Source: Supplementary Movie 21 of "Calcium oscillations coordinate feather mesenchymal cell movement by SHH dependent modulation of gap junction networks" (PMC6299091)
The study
The authors culture dorsal skin from chicken embryos, in which feather buds keep elongating outside the embryo, and study calcium signals, ion channels, gap junctions and cell movement in the bud mesenchyme.

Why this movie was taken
It appears to belong to the long-term calcium imaging of untreated, elongating feather buds (Hamburger & Hamilton stage 34). Its own legend was not available, so the absence of a drug and the explant preparation are inferred from the text and the timing. Tissue is infected with a virus expressing the calcium sensor GCaMP6s (green, brighter when calcium rises) and mCherry (red, a reference for expression level). Left panel: green and red fluorescence. Right panel: pseudocolour GCaMP6s/mCherry ratio, blue low and red high. The view is probably a virtual section from repeated confocal z-stacks; anterior and posterior sides are not labelled. The printed clock, read as h:min:s, runs from 00:00:00 to 09:08:10, with about 70 distinct frames, so roughly 8 min apart. Scale bar 50 µm.

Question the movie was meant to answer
How does calcium in the bud vary over hours, where, and how do signals in different places relate in time?

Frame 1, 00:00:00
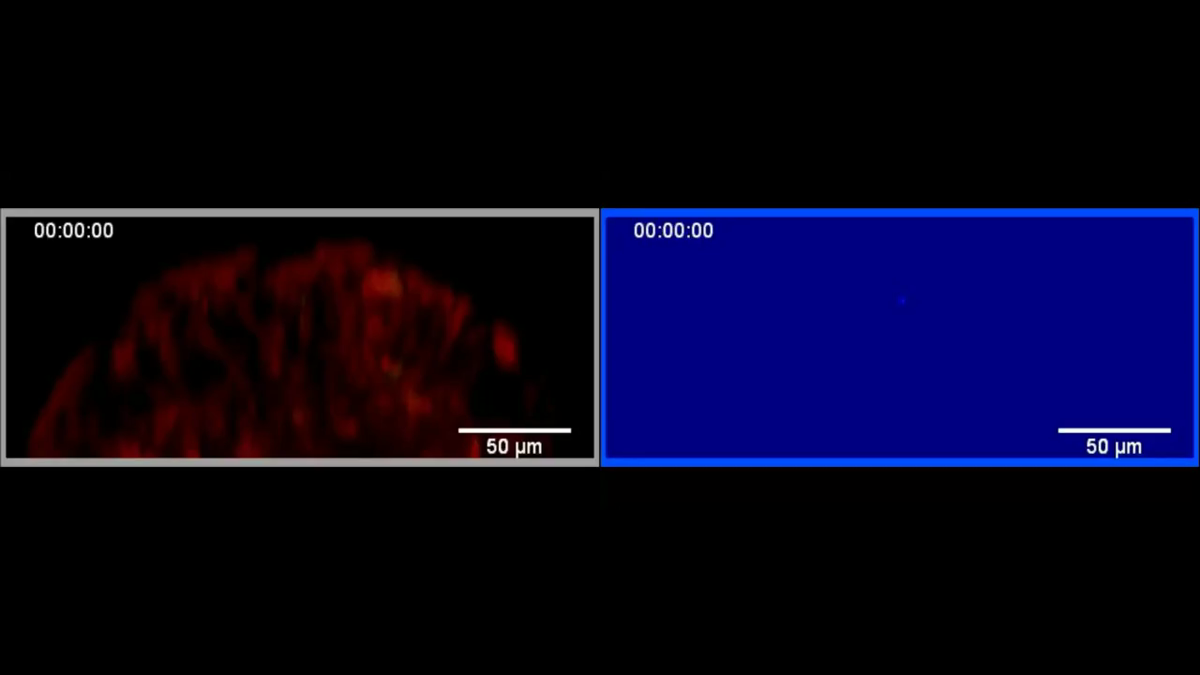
This is a feather bud in cultured chicken skin, an epithelial sleeve over a core of dermal mesenchyme whose cells rearrange as the bud elongates. In cells generally, cytosolic calcium stays near 100 nM because pumps export it or store it in the ER. Opening plasma-membrane or ER channels lets it rise within seconds, and gap junctions can pass ions and small messengers such as IP3 to neighbours, so a group of cells may signal together. Calcium in turn can adjust actomyosin contractility and adhesion, a plausible route to coordinated movement. The experiment asks whether bud cells raise calcium singly or together, where, and how this changes over hours; at about 8 min per frame it can follow slow shifts in activity but not the course of brief transients.

At the start the bud is almost entirely quiet. mCherry shows expressing cells, many elongated, throughout the dome and along its margin, so the sensor should be widely present, yet GCaMP6s is faint and confined to a few cells in one half. The ratio sits at its floor except for one weak, roughly cell-sized spot beneath the apex, perhaps a single cell with slightly raised calcium. The uniform floor may also hide small differences in resting calcium.

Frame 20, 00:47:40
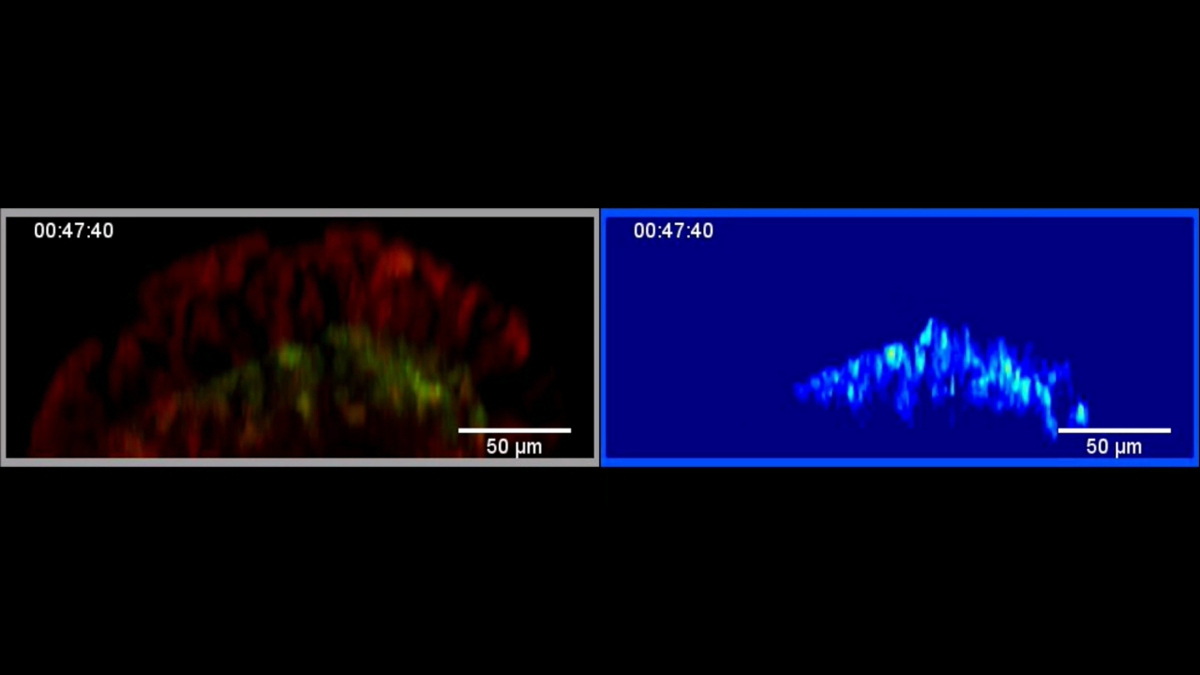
A band of cells in the bud core has raised its calcium together, following the curve of the dome some 35-40 µm beneath the outer surface. The ratio map shows a few weak cells on one flank at about 24 min, separate patches on both sides of the midline by 40 min and a nearly continuous arc by 48 min. GCaMP6s itself tells a smoother story: across the future band it has already risen about threefold by 32 min, below the ratio floor, and then climbs another fourfold by 48 min on both sides at once. The patches are therefore probably the first cells to cross the display floor during a shared, graded rise, not separate starting points. No front crosses the bud, though a fast wave could pass unseen between frames.

mCherry in the band stays almost constant meanwhile, arguing against greater expression as the cause. mCherry-positive cells outside the arc remain at the ratio floor; they are probably epithelium, making the active cells outer mesenchyme. Shared channel activation or gap-junction coupling could explain the group response, but neither is tested here. The initial spot lay in the quiet outer layer and faded within 8 min, so it did not seed this band.

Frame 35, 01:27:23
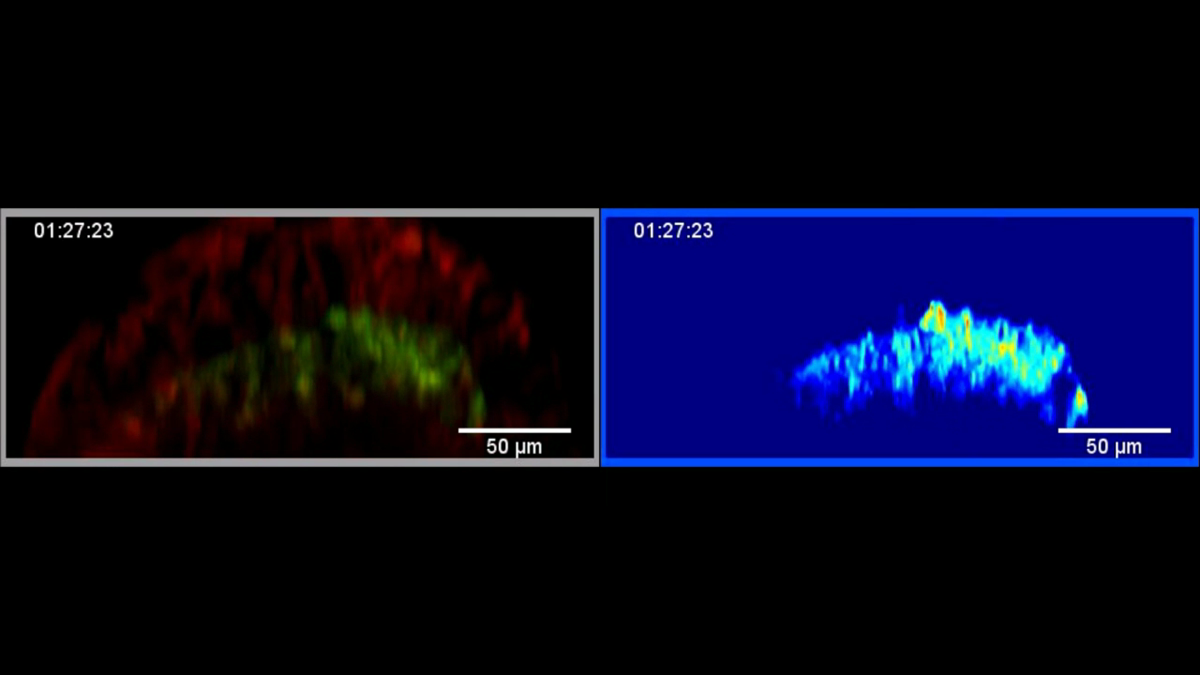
The mesenchymal band has moved from recruiting cells to sustained shared activity. Calcium steps up across most of the arc by about 56 min, then stays high through 87 min. GCaMP6s in the band rises by roughly a third in that one step while mCherry changes by only a few percent, so the rise is not bleaching of the reference, although the ratio map exaggerates it.

The group is not uniform: cells from beneath the apex down one flank hold the higher ratio, while the opposite flank stays weaker. Within the stronger half, most peaks shift among cell-sized spots between samples, but a small cluster beneath the apex and an isolated spot low on the same flank stay active.

Meanwhile the whole bud, silent outer layer and active core alike, moves about 6 µm toward its tip, which leaves the field. Growth from below would do this, but so would tissue or stage drift, and the movie cannot separate them.

Such a plateau could reflect continued calcium entry, or many brief, repeated transients sampled at different phases; 8 min sampling cannot separate these. Gap-junction coupling could keep the group raised together while individual cells fluctuate, but that is a guess. The outer layer still stays at the ratio floor, so activity has not spread into it.

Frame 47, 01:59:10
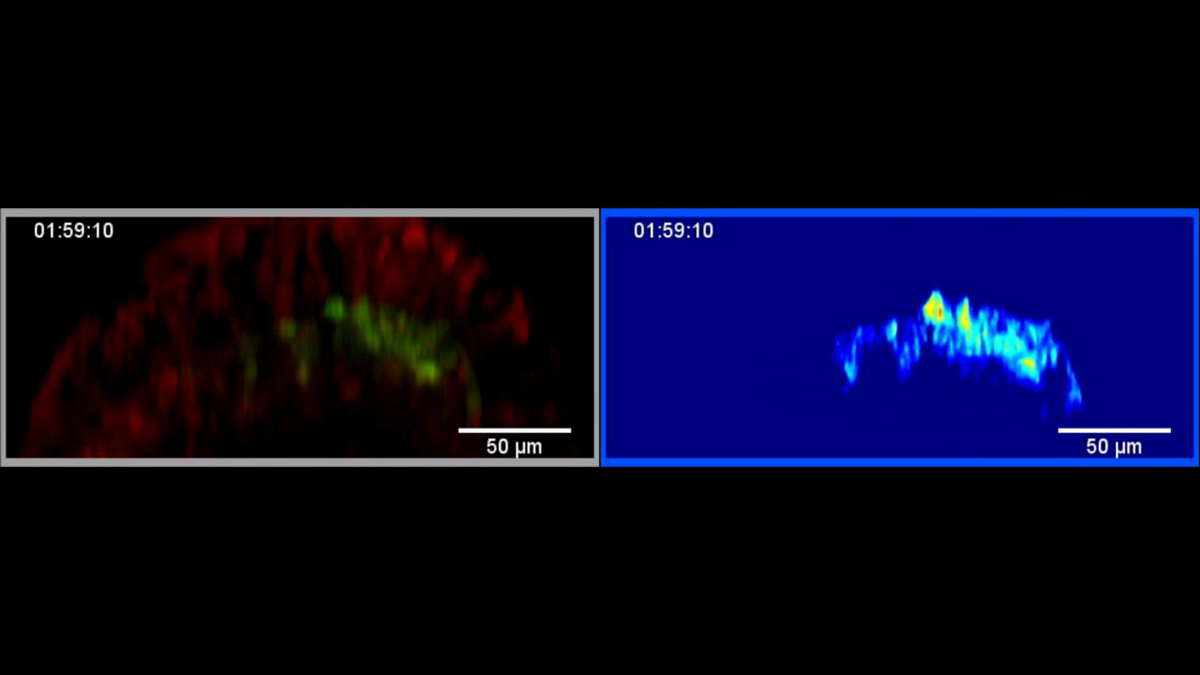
The mesenchymal group is disengaging, more gradually than it switched on and from its weaker side first. Between 87 and 119 min, cells at the outer end of the weaker flank fall to the ratio floor, and the arc breaks into separate cell-sized patches, while the stronger flank remains continuous but thinner, losing mainly its deep side. On the weaker flank GCaMP6s drops by about 80% after 95 min while mCherry there falls by less than a tenth, so these cells are still present and their calcium really falls. Poorer detection may still add to the loss in the deepest core, where mCherry does dim.

A cell beneath the apex behaves differently: its GCaMP6s rises to a new level by 95 min and holds it while the weak flank declines. Its ratio peaks near 103 min and then eases, but mainly because its mCherry appears brighter. Any coupling therefore does not hold all cells at one level; local entry, release or pumping must differ. The isolated low-flank spot fades steadily, its GCaMP6s reaching about a third of its 87 min level.

Probably calcium removal is overtaking a waning influx, or cells are firing less often; cells nearest threshold would then drop out first.

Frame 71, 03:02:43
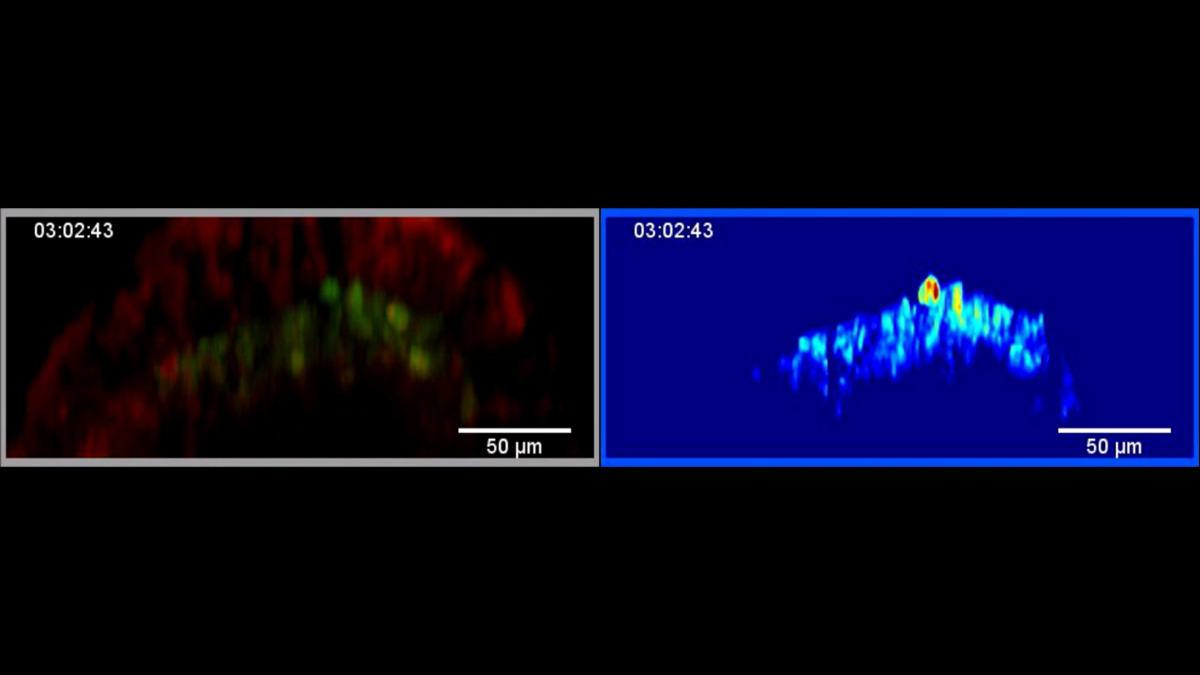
The mesenchymal group has passed through a trough and engaged again, so the decline in my last note was the falling phase of a slow fluctuation, not a shutdown. Calcium bottoms out near 135-143 min, when the weaker flank keeps only a few cell-sized spots and the stronger flank dims. By 151 min separate patches reappear along the weaker flank, including far from the apex, and they fill in by 183 min. No front is visible, and the rise is slower than the first switch-on. GCaMP6s on the weaker flank grows several-fold while mCherry there changes by only a few percent, so this is calcium and not better detection. The flanks are now nearly equal, so their asymmetry is not fixed.

The cell beneath the apex runs against the trend: its GCaMP6s climbs by about half between 119 and 143 min, while its neighbours sink to their lowest, and then stays high. It is therefore not simply following its neighbours, and nothing spreads visibly from it.

Probably influx or release recovers across the group, perhaps through store refilling or renewed channel opening, with coupling aligning the cells.

The bud as a whole moves a further 5-6 µm toward its tip, outer layer and core together, by growth or drift.

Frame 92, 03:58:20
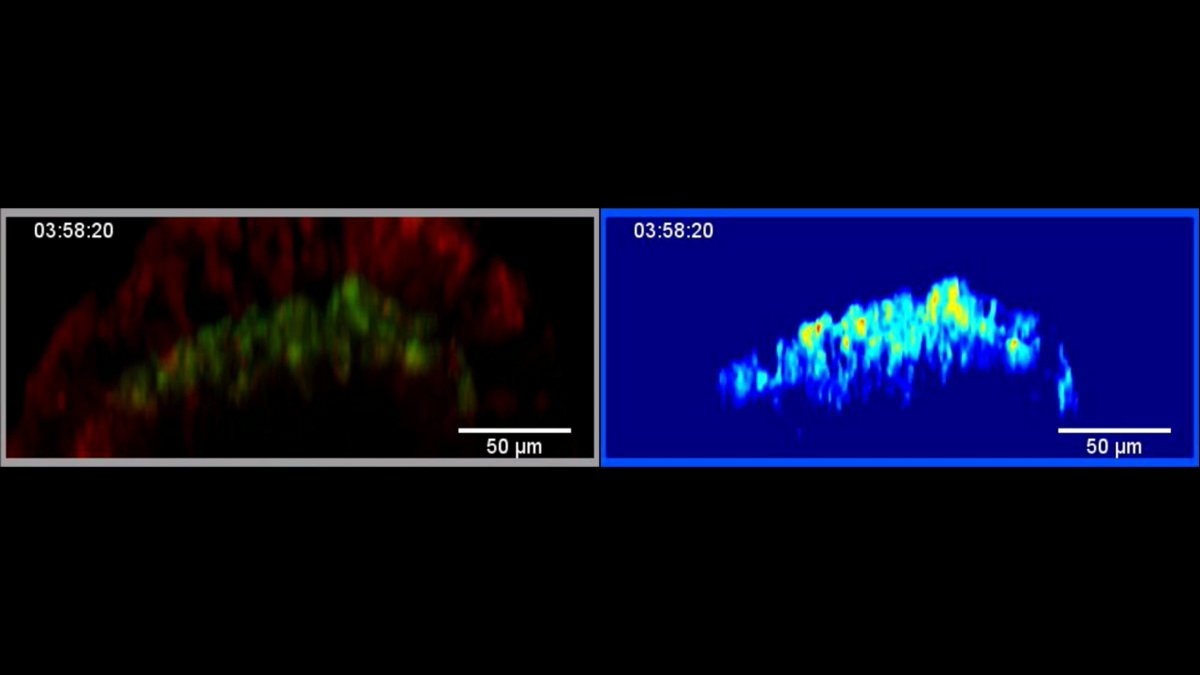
The mesenchymal group keeps engaging and its activity spreads sideways and deeper, now mostly along the formerly weaker flank. At its outer end, cells that were at or near the ratio floor become active between 183 and 238 min, carrying the active edge some 30-35 µm along the flank, with much of that gain near 214 min. mCherry-positive cells were already there and hold their brightness while GCaMP6s rises several-fold, and separate spots brighten nearly in place and then fill in, so this is recruitment and not migration of already active cells. The spread is far too slow for an ordinary propagating calcium wave. From about 230 min several peaks light within this flank, while the opposite flank stays moderate and patchy; the isolated low-flank spot strengthens modestly.

Beneath the apex, the cell that had stayed active longest disappears between 183 and 199 min. Its GCaMP6s and mCherry vanish together, so it has left the section or lost its contents, perhaps by dying; its calcium is not known to have fallen. Its neighbours stay high and the band keeps growing, so the band does not depend on this cell as a pacemaker in the section. Probably distributed excitability, perhaps aided by coupling, sustains activity. The outer layer remains at the floor.

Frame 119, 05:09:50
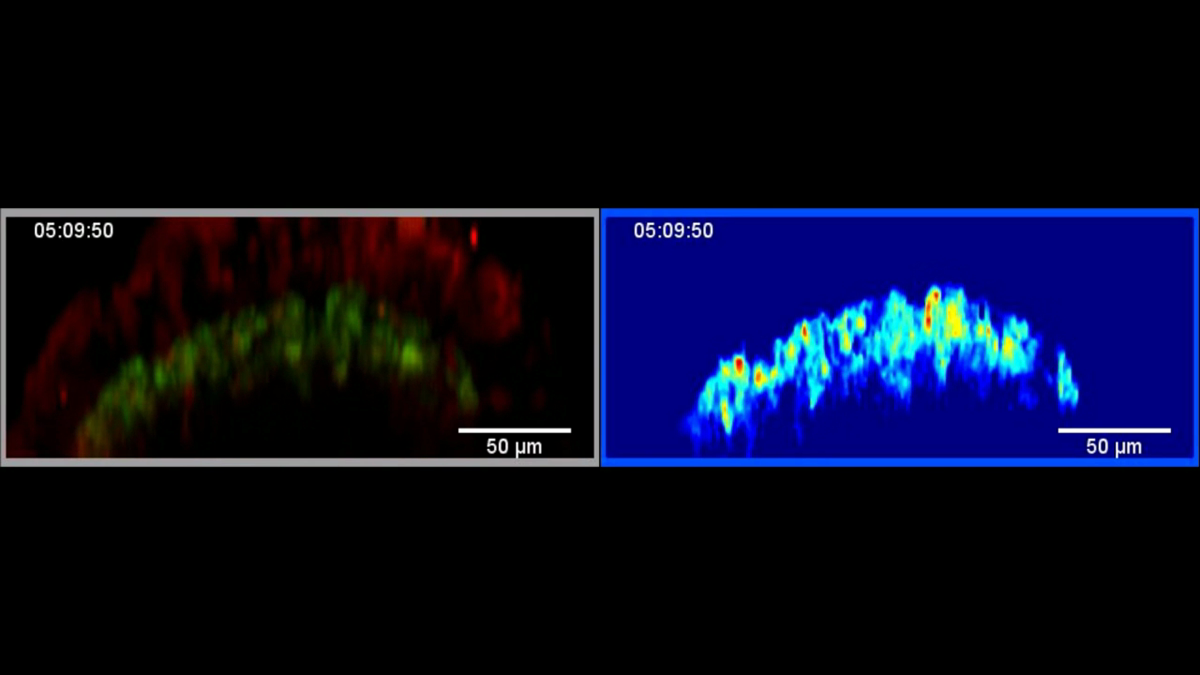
Mesenchymal cells farther down the formerly weaker flank are joining, so the active group now follows more of the dome toward its base. Recruitment is gradual: the outer cells strengthen by about 262 min, reach high peaks by 286 min, and weakly active cells extend the edge again by 310 min. Several peaks stay nearly in place while the edge advances some 20 µm, which again favours recruitment over migration of active cells. mCherry-positive cells already near this end now gain GCaMP6s signal, so calcium rise is likelier than new expression, though a section shift could still contribute.

One outer cell-sized spot peaks at 286 min, weakens by 294 min and is high again at 310 min. The cluster beneath the apex fluctuates on a different schedule, strong near 270 min, lower at 286 min, then stronger again. The group therefore shares a raised state without synchronised peaks. Perhaps widespread influx sustains that state, while local store release or channel opening sets individual peaks.

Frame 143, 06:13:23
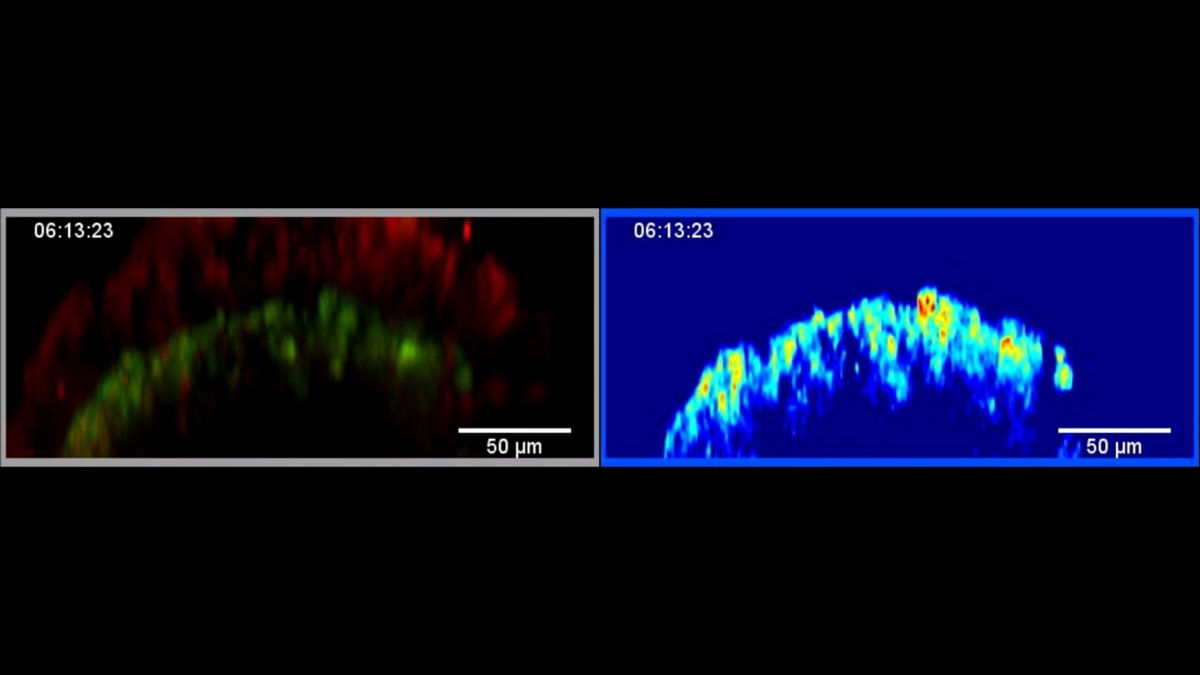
The mesenchymal group holds its raised calcium state for another hour, and cells keep joining at its outer end. Down the formerly weaker flank, the active edge creeps roughly 10 µm farther toward the base, to the image margin; mCherry was already present there and stays level as GCaMP6s rises, so recruitment continues. The strong outer spot subsides after 326 min into broader, moderate activity.

Beneath the apex, two adjacent cell-sized spots swap places as the highest in the ratio map, one leading at 318 and 373 min, the other at 326 min, and both high at 358 min. Averaged over each spot, however, the ratio varies by only about a tenth around a high level, so this is closer to a shared plateau with small fluctuations or noise than to alternation, and it does not show whether the two cells are coupled.

The core's mCherry is fading: across the active area it falls by about a sixth in this hour and GCaMP6s by a tenth, while outer-layer mCherry holds. A slowly rising ratio there is therefore weak evidence for rising calcium, and the weak ratio signal deeper in the core could be noise. The presumed epithelium stays at the floor despite clear mCherry.

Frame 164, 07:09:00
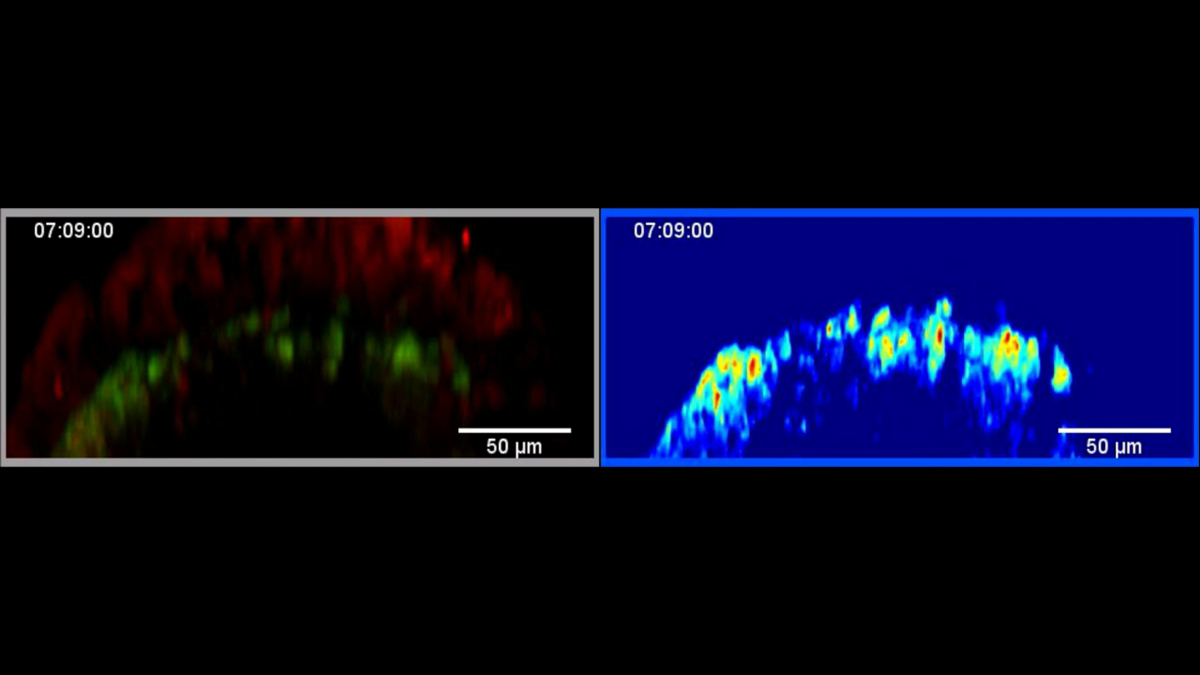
The mesenchymal band thins from its middle, partly because calcium falls and partly because active cells drop out of view. Beneath the apex, the long-active cell loses mCherry and GCaMP6s almost together: both are strong at 381 min, mCherry has halved by 389 min, and both are gone by 397 min. mCherry fades slightly first, so the ratio peaks at 389 min as the cell vanishes; that peak is not a burst of calcium. Its neighbour toward the opposite flank, hottest from 397 to 413 min, dims in both reporters by 421 min. The silent outer layer keeps its mCherry and shifts by only 1-2 µm, so gross section drift is unlikely. Individual cells leaving the section, dying or losing reporter remain possible.

Real disengagement happens alongside. On the apex's side nearer the formerly weaker flank, a spot loses some 90% of its GCaMP6s between 389 and 429 min while mCherry there falls only about a fifth. The shoulder beyond loses about two thirds of its GCaMP6s and half its mCherry since 373 min, leaving a gap by 429 min, so both causes probably contribute.

Farther down that flank, one cluster's GCaMP6s rises by about half by 413 min without more mCherry; the opposite flank and its isolated spot persist. Distant cells therefore raise or keep calcium without a continuous active band between them.

